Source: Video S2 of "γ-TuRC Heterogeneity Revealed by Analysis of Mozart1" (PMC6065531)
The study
Microtubules are nucleated by multi-protein γ-tubulin ring complexes (γ-TuRCs), which are recruited to different microtubule organizing centres. Mzt1 is a small protein known as a γ-TuRC component in other organisms. The authors use tagged and mutant flies to ask where Mzt1 is found and what it does, including during sperm development.

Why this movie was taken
It is part of the description of Mzt1 localization in the testis. It shows a live Drosophila spermatocyte in prometaphase of meiosis I, with parts of neighbouring cells around it. Green is sfGFP-Mzt1, tagged at the endogenous mzt1 gene; red is RFP-PACT, a centriole marker expressed from the polyubiquitin promoter. No mzt1 mutation or drug treatment is mentioned for this movie. Single two-colour merged panel, time-lapse epifluorescence according to the legend, one image every 20 s, played at 8 frames per second; 18 frames. No clock or scale bar is visible in the frames shown.

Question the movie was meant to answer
Where is Mzt1 in a spermatocyte during prometaphase of meiosis I, relative to the centrioles and the rest of the cell, and does this change over time?

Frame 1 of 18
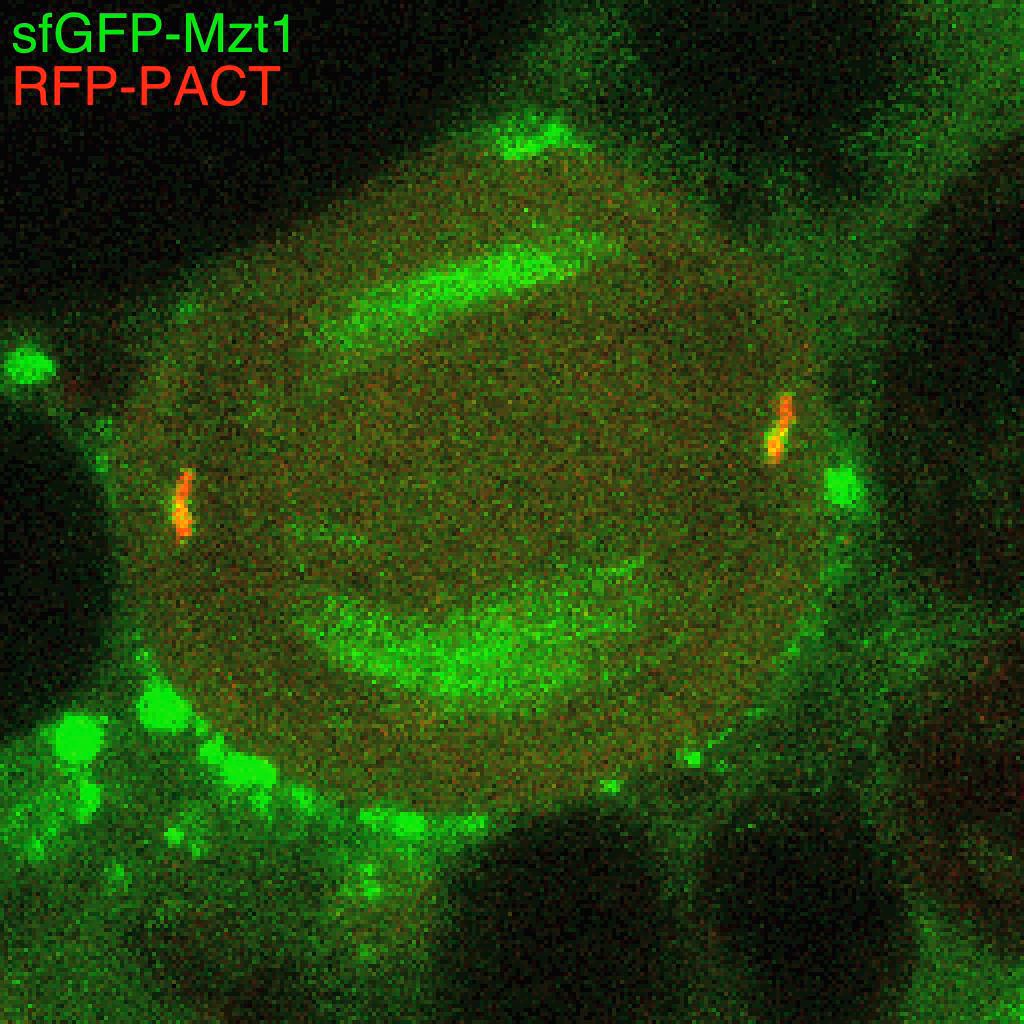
This is a primary spermatocyte entering the first meiotic division. Its two centrosomes organise a bipolar spindle that will separate homologous chromosomes, which are already paired. Drosophila spermatocytes carry unusually long centrioles, normally a V-shaped pair at each pole, which later serve as basal bodies for sperm flagella. In other work γ-tubulin lies along these centrioles before meiosis and moves into pericentriolar clouds as meiosis begins (PMC3438536). The movie asks whether Mzt1 follows γ-TuRCs into that material, sits on the centrioles themselves, or goes elsewhere.

The centrosomes have already separated to opposite sides of the cell, consistent with prometaphase. RFP-PACT marks each as a short, slightly bent rod, and sfGFP-Mzt1 overlaps it unevenly, from the middle toward one end and least at the other tip, without an obvious broad cloud around it. That suggests a centriole-associated pool, though the resolution cannot assign proximal or distal ends.

Two broad sfGFP-channel bands flank the central spindle region, running roughly pole to pole. They resemble the mitochondria known to line the spindle outside its membranes (PMC8870657). A separate GFP-Mzt1 line also showed signal close to mitochondria in meiotic spermatocytes (PMC8511327), so the bands may be a second Mzt1 pool. Autofluorescence remains possible, because no untagged control is shown. The same caution applies to the bright bodies around the cell's edge. Diffuse signal fills the cytoplasm, probably including soluble Mzt1. The microtubules and chromosomes are unlabelled.

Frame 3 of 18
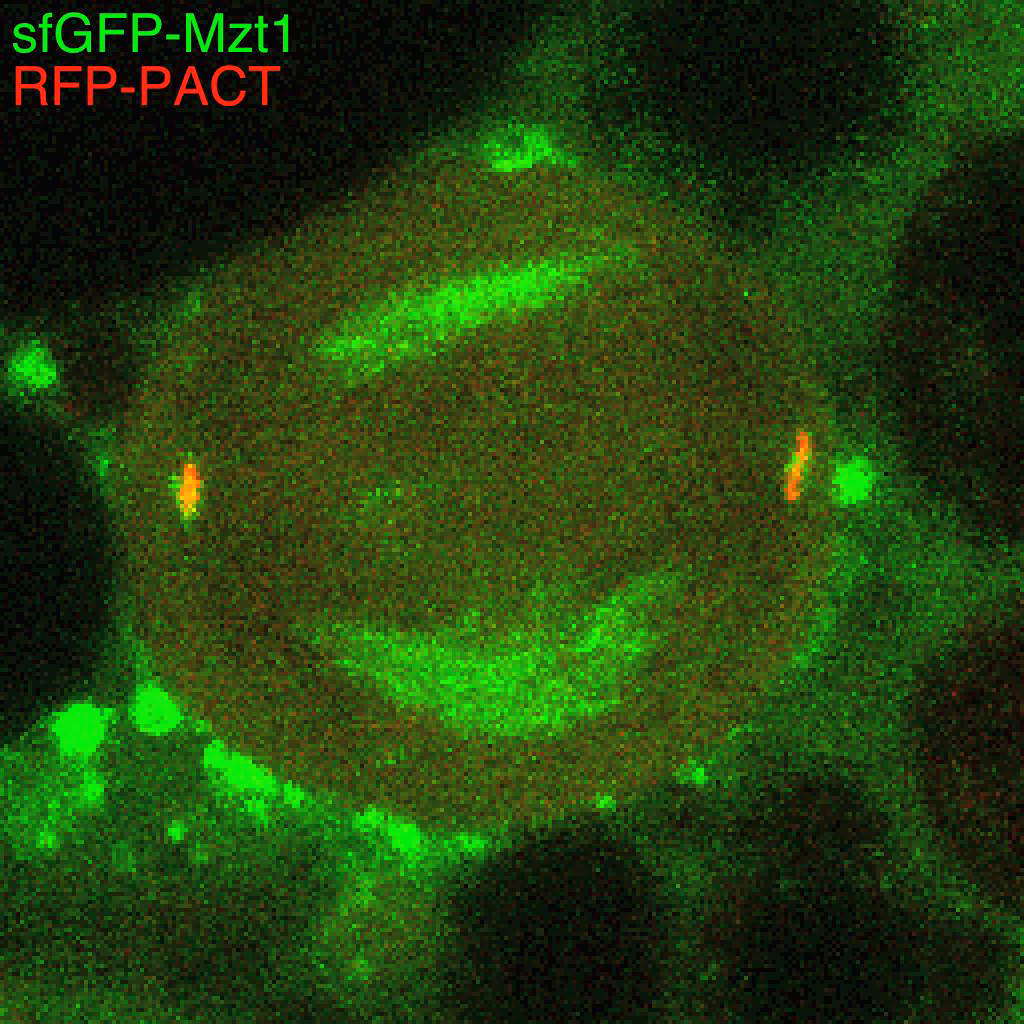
The two spindle poles are turning within the cell while Mzt1 stays on the centrioles. Over about 40 s, one centriole shifts one way along the cell edge and the opposite one shifts the other way, so the line joining them rotates by roughly 5° in steady steps at nearly constant separation. The upper flanking band hardly tilts and the lower one only by about 3°, and the bodies outside the cell stay put, so this is not simply the whole cell rotating. Astral microtubules pulled by cortical dynein could swing the poles like this, but neither is labelled.

The left RFP-PACT rod looks shorter, most likely because part of the centriole pair is tilting out of the focal plane, since centrioles do not shorten this fast. Mzt1 still overlaps each rod. Around the left one it spreads slightly past the outer edge of RFP-PACT, too narrowly to call a pericentriolar cloud and perhaps only blur. On the right centriole the overlap now lies at the middle of the rod, so the earlier lean toward one end may reflect tilt, noise or movement between channel exposures.

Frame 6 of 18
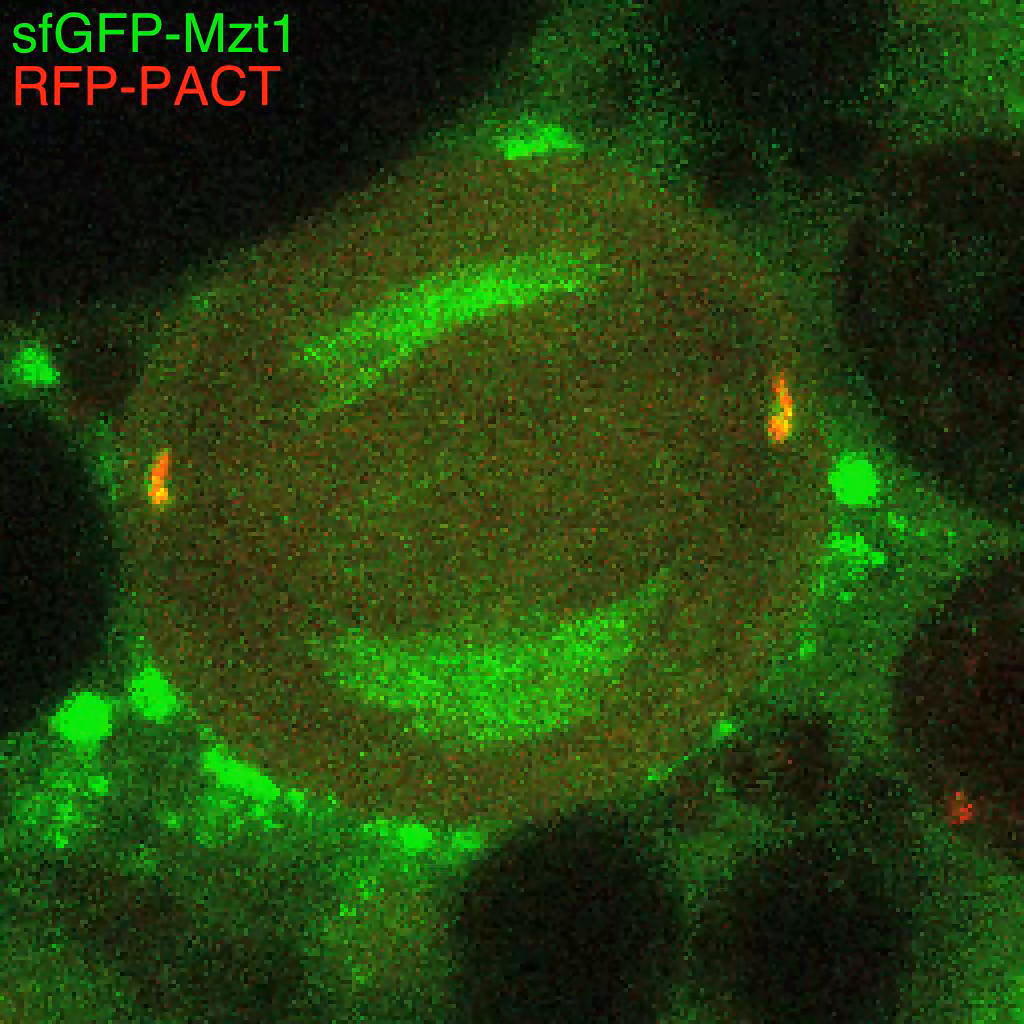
The spindle rocks rather than turning steadily: the axis between the centrosomes swings by about 10° in the first 20 s, pauses, then swings back more than half that far by the current frame. The upper flanking band tilts and returns with it and the lower band partly does, while most bright bodies around the cell stay in place, so the poles, spindle and lining organelles probably turn together inside a still cell. The bands followed the smaller turn before this only weakly, so the coupling may be loose. An imbalance of dynein pulling on astral microtubules could cause the rocking, but this remains a guess.

Mzt1 remains on both centrioles throughout, with no broad cloud. As the axis swings, the left RFP-PACT rod becomes L-shaped, with a short arm pointing into the cell, probably the second centriole of the V-shaped pair tilting into view. Mzt1 is richest around that corner. On the right rod it is strongest from the middle toward the lower end, just where the rod bends. A neighbouring RFP-PACT spot shows no obvious Mzt1, but one faint spot cannot establish a centriole lacking it.

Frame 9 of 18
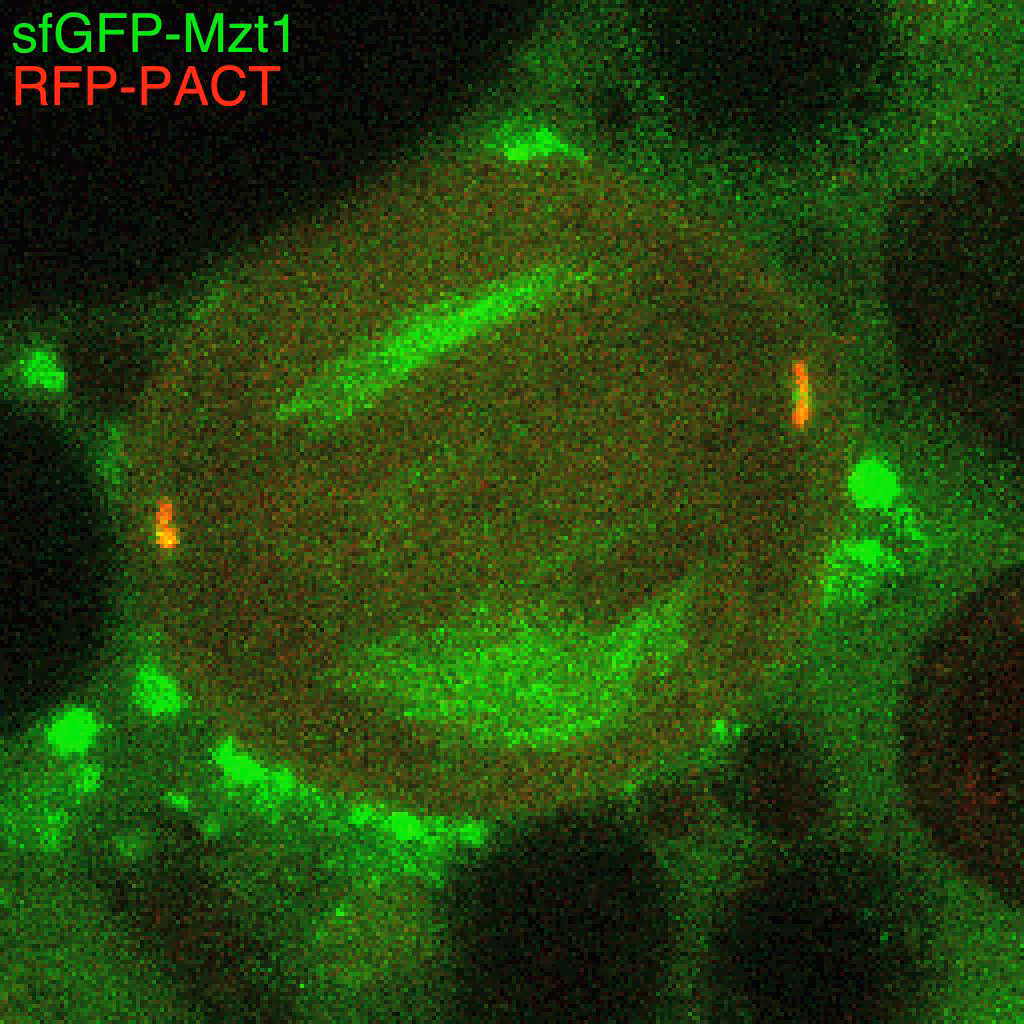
The spindle keeps rocking without settling: the axis between the centrosomes swings by roughly 8°, back by about 10°, then again by about 7°, reversing at each 20 s step. The upper flanking band tilts with it each time and the lower one less so, while the bodies around the cell edge hardly turn, which supports poles, spindle and lining organelles moving together. At this sampling, the true swings may be faster and larger, and the earlier "pause" may simply be a missed cycle. Alternating dynein pulls on astral microtubules remain a guess. The centrosomes move only slightly further apart, by about 4%, so there is no sign of anaphase elongation.

Mzt1 stays on both centrioles, with no surrounding cloud. The left RFP-PACT rod is again L-shaped at the first swing, and Mzt1 is strongest near the corner, as if it sits where the two centrioles of the pair meet. On the right-hand rod the overlap lies from the middle toward the thicker, bent end at some moments and mid-rod now, so its exact position remains uncertain while the poles move this fast. The neighbour's RFP-PACT spot has disappeared, probably out of focus, so it cannot serve as a comparison.

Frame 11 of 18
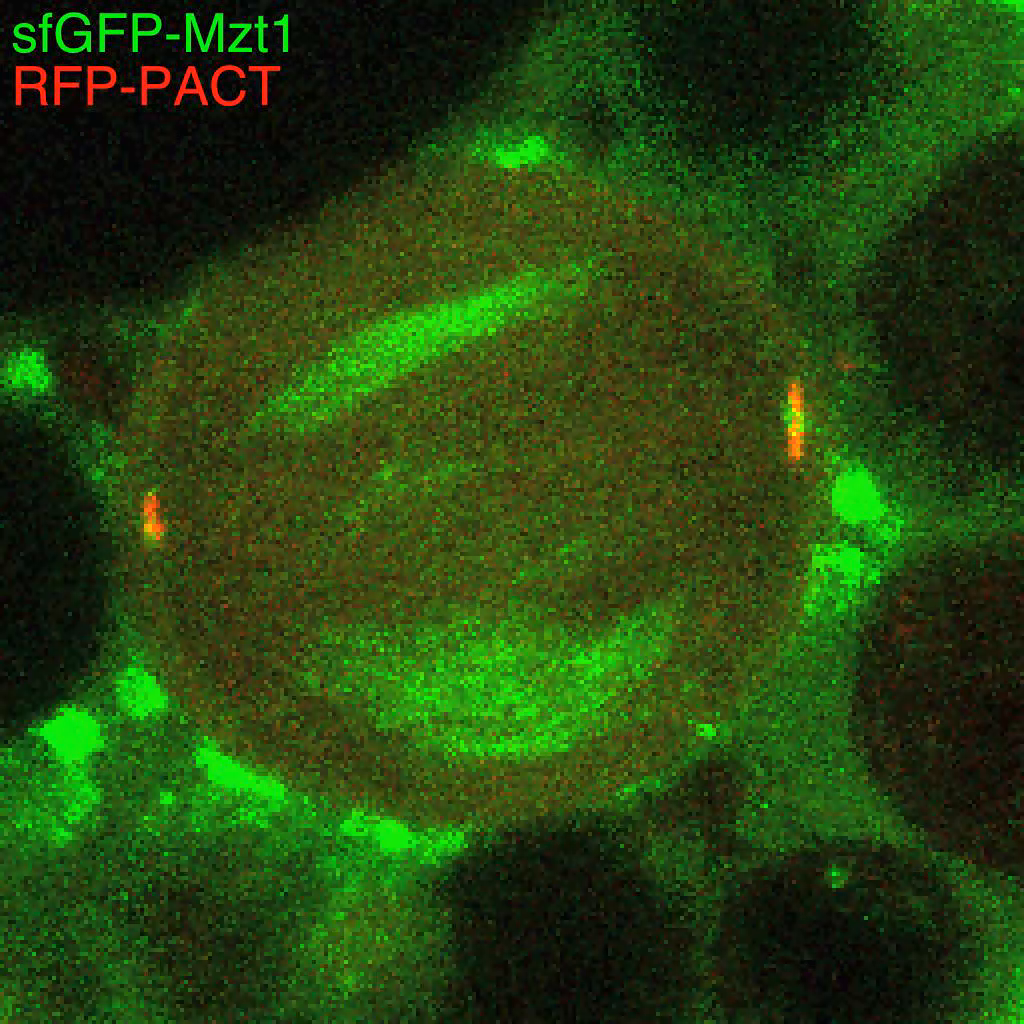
The spindle is still rocking, now through smaller swings: the axis between the centrosomes tilts about 3° further in the first 20 s, then swings back by about 6°. The upper flanking band steepens and flattens with it, again as if poles and lining organelles were coupled. The neighbouring tissue beside the right-hand pole also shifts, but in the opposite direction to that pole, so it does not explain the reversal. Pole separation is essentially unchanged, so the cell shows no sign of anaphase.

Mzt1 stays on both centrioles without gathering a broad cloud. The left RFP-PACT rod again shows its short side arm at the lower end, as in earlier swings, which fits the second centriole of the V-shaped pair tilting in and out of view. On the right rod, now at its longest, Mzt1 is concentrated mid-length, where RFP-PACT dips. In other work PACT is missing from the hinge between paired centrioles (PMC3438536), so Mzt1 probably sits at or near that junction rather than at one end of a single centriole.

Faint streaks between the bands, roughly along the spindle, could be thin membranes or mitochondria; spindle-bound Mzt1 cannot be excluded without a microtubule marker or an untagged control.

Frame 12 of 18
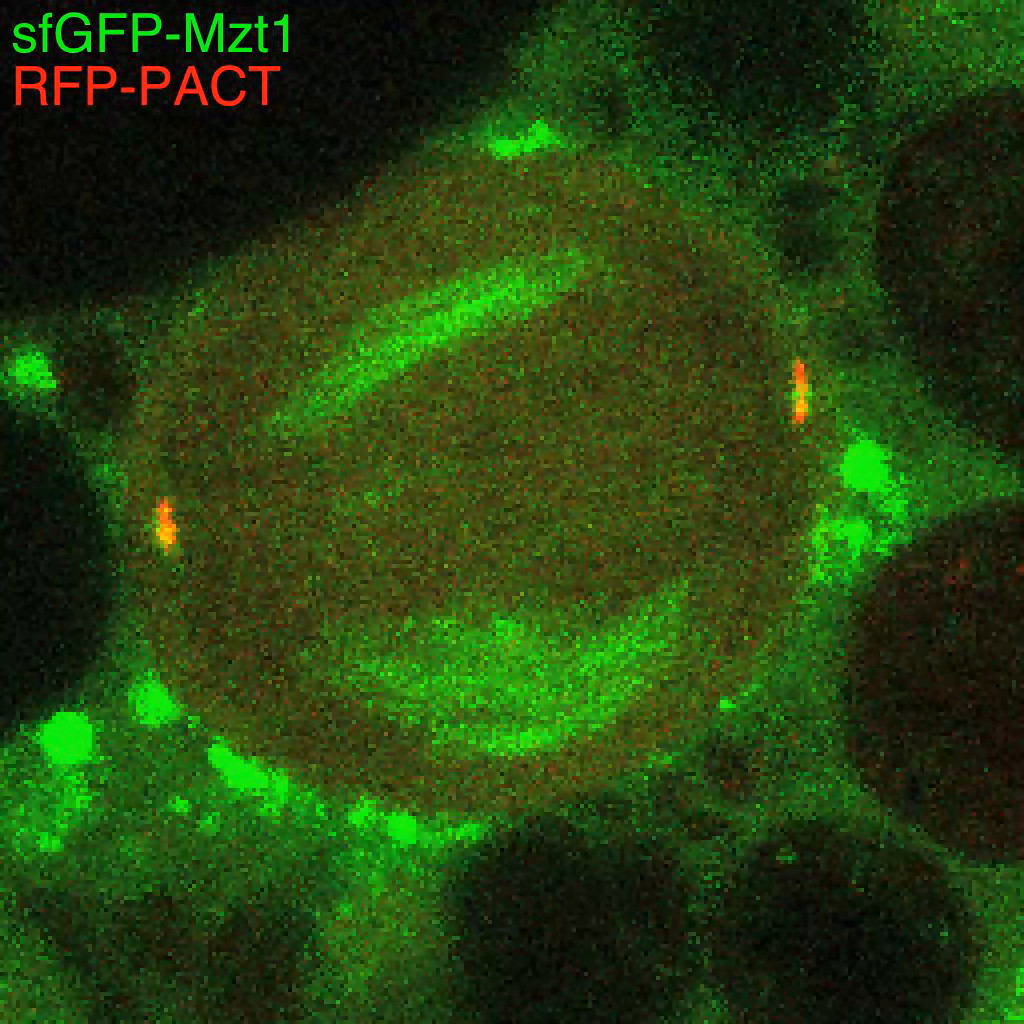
The right-hand side of the spermatocyte shifts together with its surroundings in these 20 s. The axis between the centrosomes tilts a further 3° or so, almost entirely because the right centriole moves, in step with the bright body beside it. The left centriole moves far less, and the bodies on the left and below also move little, so the cell as a whole does not rotate. This is more likely a local push or slip of the tissue, perhaps from pressure in the preparation. This small swing therefore gives no evidence for dynein pulling. It does not account for the earlier, larger swings, when the bodies outside hardly turned. Pole separation is unchanged, so anaphase elongation has not begun.

Mzt1 stays on both centrioles with no broad cloud. It overlaps the right rod from its middle into its lower half, leaving both tips mainly RFP-PACT, and the left one mainly in the lower half, so the distribution remains uneven. The left rod's side arm is no longer distinct, and the streaks between the bands have faded, probably through a focus change.

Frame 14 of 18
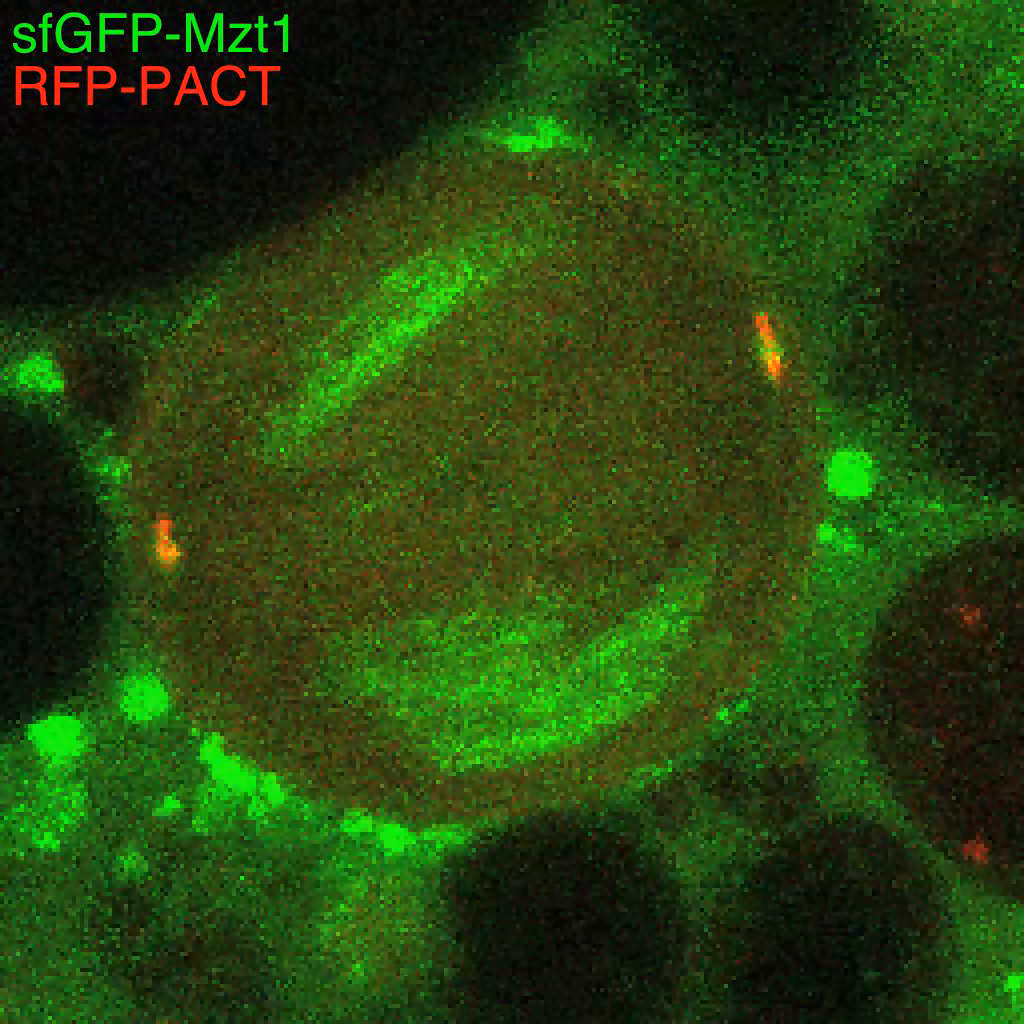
The spindle makes its largest swing so far inside a nearly still cell. The axis between the centrosomes tilts about 10° in the first 20 s, then returns by roughly 4°, while the bright bodies outside the cell barely move in the first step. The local tissue shift seen just before therefore does not explain this swing. The right-hand rod turns with the axis and the upper band steepens by a similar angle, as expected if poles and lining organelles are mechanically linked. Uneven astral pulling remains a guess. Pole separation shows no anaphase-like increase.

Mzt1 stays on both centrioles without a broad cloud. At the peak of the swing the left centriole dims in both channels, probably by leaving focus, then recovers. On the right rod, the upper end has carried mainly RFP-PACT for three images, with Mzt1 in the middle and lower part, so uneven distribution looks credible. The left rod again shows a small foot at its Mzt1-richer lower end, possibly the junction of the V-shaped pair.

Two faint RFP-PACT spots come into view in a neighbour, probably through a focus change. Neither shows obvious Mzt1, but both are too dim to establish its absence.

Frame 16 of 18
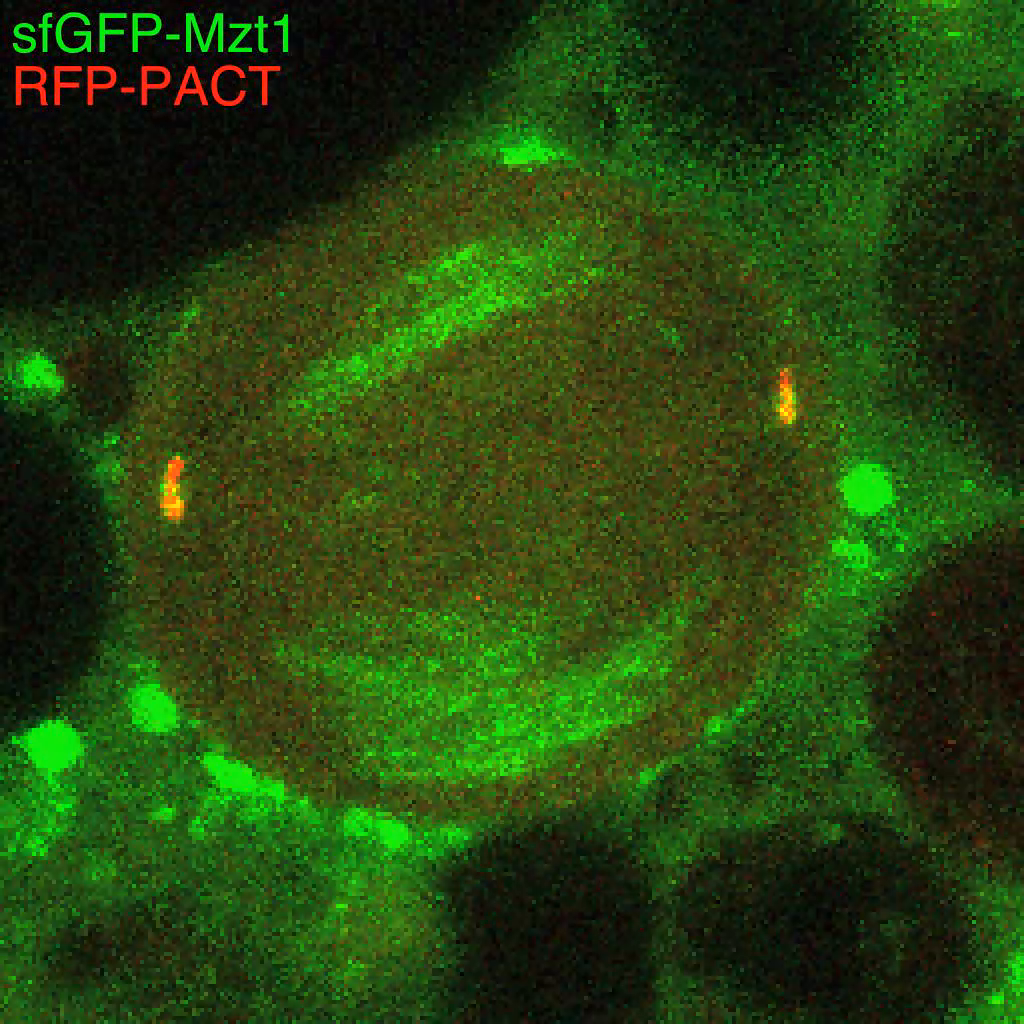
The spindle swings back, first quickly and then slowly: the axis between the centrosomes loses about 8° of tilt in 20 s, then only about 2°. The bodies just outside the cell hardly rotate, while both centriole rods turn in the same sense as the axis and the upper band flattens. Poles, spindle and lining organelles therefore again seem to move as one unit, perhaps through uneven astral pulling. Pole separation does not increase, so there is no sign of anaphase elongation.

Mzt1 stays on both centrioles without a broad cloud. The right rod's upper tip keeps mainly RFP-PACT while Mzt1 fills the rest, and the left rod is likewise Mzt1-richer at its lower end. Movement between channel exposures, which I suspected earlier, should shift the overlap oppositely at poles moving in opposite directions, so it explains this poorly. A fixed offset between channels could still do so, because both biases point the same way.

